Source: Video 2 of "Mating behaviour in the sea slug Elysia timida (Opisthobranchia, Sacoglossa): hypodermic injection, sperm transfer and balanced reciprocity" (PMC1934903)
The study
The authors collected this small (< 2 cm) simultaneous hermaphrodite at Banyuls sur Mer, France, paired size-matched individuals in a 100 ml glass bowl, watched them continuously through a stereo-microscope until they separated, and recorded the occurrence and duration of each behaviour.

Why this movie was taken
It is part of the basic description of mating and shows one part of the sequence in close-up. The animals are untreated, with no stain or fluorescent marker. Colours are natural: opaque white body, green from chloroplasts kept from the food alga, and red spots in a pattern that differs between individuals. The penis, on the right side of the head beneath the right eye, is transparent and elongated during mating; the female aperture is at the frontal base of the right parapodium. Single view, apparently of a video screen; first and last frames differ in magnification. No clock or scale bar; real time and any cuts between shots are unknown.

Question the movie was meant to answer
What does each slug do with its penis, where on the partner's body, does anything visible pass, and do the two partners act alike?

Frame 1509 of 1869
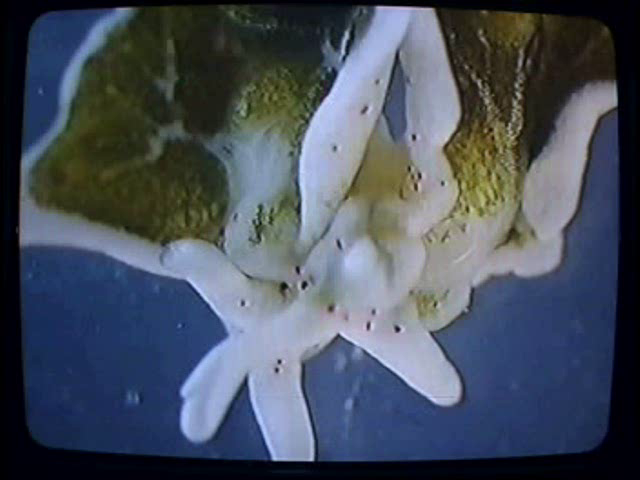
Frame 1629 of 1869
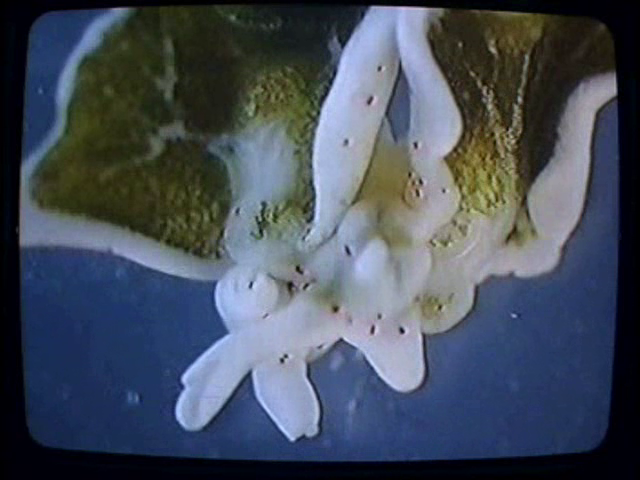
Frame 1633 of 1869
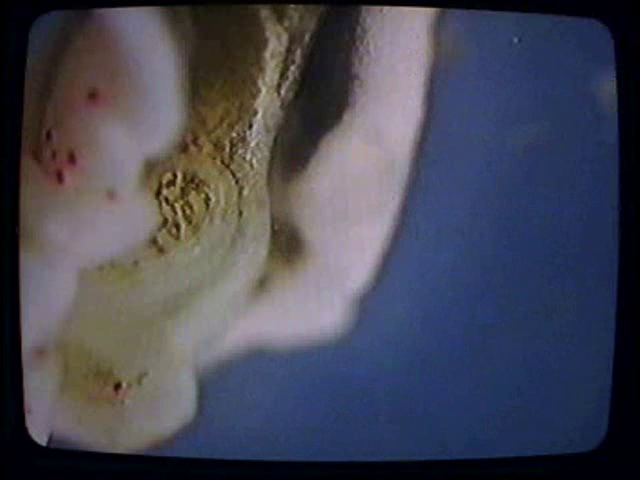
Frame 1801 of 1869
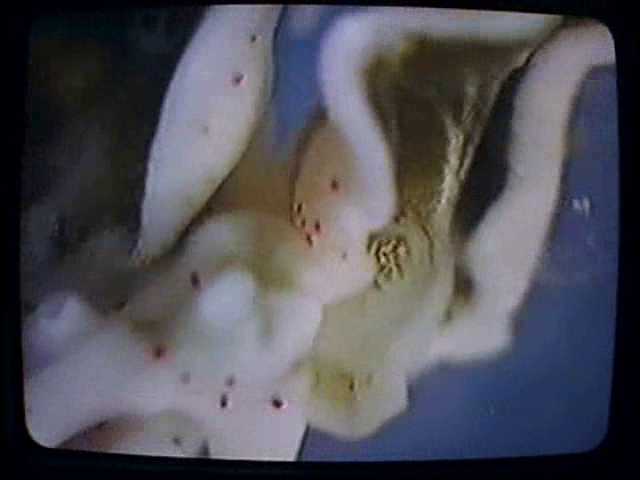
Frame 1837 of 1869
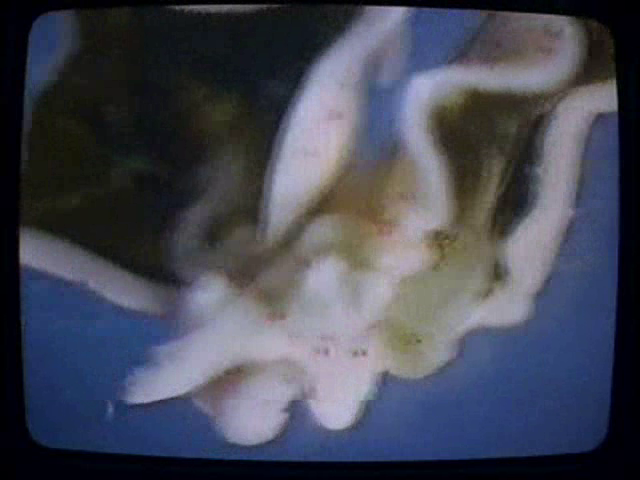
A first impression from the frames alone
Concentric rings form around one compact spot on the neck during the interlocked phase. Creases gather by 1602-1629. The close view at 1633-1762 shows nested arcs centred on a compact knot of tubules. The notes explain them as general body-wall contraction, but rings around one focus would also suit local tethering, a pull or push from beneath, or swelling under thin skin. In the opening shot what looks like the same region shows loosely spread granular tissue without rings. A probe or injected fluid is only a guess, because the centre is partly covered by the spotted fold and no tip is visible.

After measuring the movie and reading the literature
Curved skin folds at the slug's injection area
In one close-up of one mating sea slug, a sharp curved skin fold with fainter ones inside it borders a bunched patch of green gut tubules, in the area where partners usually inject each other, but the film is cut just before it appears, so its cause cannot be seen.

First, what is missing: no unmated slug, no uncut view of the arcs forming and no section exist here, so their cause is untested. The pattern is seen in one slug, in one close-up and the shot after it, and in neither of the two other movies.

Elysia timida mates head-to-tail, each slug reaching with a transparent penis on to the front of the other's back. The first reader saw concentric rings gather around one spot on the lower slug's neck. Something real is there, but less than was claimed.

In the close-up from frame 1633, a tight knot of green gut tubules is bordered on its free side by a sharp dark arc. In 9 of 9 frames measured to 1729 the arc stays 56-58 pixels from the knot centre and fits a circle over about 70 degrees. In frame 1633 control points gave a tenth of its contrast or less. Inner creases are weak and were undetected by 1729. The outer margin has a different centre. The other side is under the spotted fold, so no full ring is seen.

The claim that rings form is not supported. The movie is cut between 1629 and 1633. Before it there is one bright arc whose contrast does not change from 1509 to 1629. Fine texture beside it rose slightly in that window, and the fold came closer (89 to 68 pixels from 1441), but the neck spot moved away from the arc (42 to 58), so this is not plain shortening. Zoom alone does not explain the change: the arc survives shrinking and appears in lower-power frames 1817-1833. It is absent at 453-481.

The site is better read as the rear of the pericardial prominence, seen as a smooth dome at 853-961. Folding of thin skin there during the interlocked posture is the plainest reading (about 50%), helped by broad pale arcs along a dome in Video 1. Against it, the opening shot, the left partner and Video 3 show that posture without the arc.

A local effect of the partner's penis or fluid remains open (about 30%). The authors place 123 of 132 injections in an area including this site, and found four SEM bumps in one slug injected four times (Fig. 4). But no tip, hole or fluid was seen at the knot. The paper does not mention the arcs; my searches found no description, though older Elysia papers were not read.

Uncut footage with the fold lifted, and unmated slugs bending the same way, would decide.

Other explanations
1. Local response to the partner's penis or injected fluid: bump, dimple, tether or local contraction (about 30%). For: the authors' main injection area includes the posterior pericardial prominence and its surroundings (123 of 132 transfers), the movie is captioned 'Hypodermic transfer', one injected slug had four SEM bumps after four injections, and the strong arc is centred on one spot. Against: no tip, puncture or fluid was seen there in the frames viewed; strong-arc radius is constant 1633-1729; the fold hides part of the centre. 
2. Fixed organ outline revealed by zoom (about 10%). For: the dome border is permanent, pale arcs in Video 1. Against: strong arc absent at 453-481; visible after down-sampling. 
3. The transparent penis lying in a curve (about 3%). For: it is transparent and reaches one third of body length. Against: no free end can be traced; arc and knot keep a fixed spacing. 
4. Camera or compression artefact (<1%). Against: persists through pan, zoom and one cut. 
The remaining few per cent is some other cause.

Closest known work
PMC1934903 (opened, source) is nearest: same species, place and mating phase; bumps by SEM 5 h after mating. What is left as new is only a description, in one living slug, of a curved crease around a tubule knot there; no link to the bumps is shown. PMC3984499 (opened, Elysia passages only; hits only in its reference list): review of accessory fluids delivered through the body wall. PMC3425583 (opened for swelling, contraction and injection-site words; no match): traumatic mating in Siphopteron. PMC3898781 (opened for mating and pericardium): only says E. timida mates as described. PMC8802240 (abstract only, not opened): traumatic insemination in flatworms. Seven searches found no description of such folds. Older work on E. maoria, E. subornata and E. patina cited by the source was not read and may contain it.

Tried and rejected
'Rings form during 1602-1629': not supported; one bright arc already by 1389-1509, no contrast growth, and the ring view follows a hard cut. 'All arcs share one centre': true of the strong arc, false of the outer margin. Growing swelling: strong-arc radius constant 1633-1729. Whole-neck shortening before the cut: spot-to-fold changed 4% (1441-1629) and neck-to-arc lengthened. Zoom alone: rejected by down-sampling and 1817-1833. Automatic arc search (a check crashed) failed its positive control: it locked on to the fold or knot edge in 1633-1713 and scored 1805 lowest, so its scores are discarded and only its scale-matched pictures used. Landmark scaling across the cut differed between landmarks, so no strain is claimed. The partner has a rounded bulge with branched tubules in the equivalent place but no arcs.

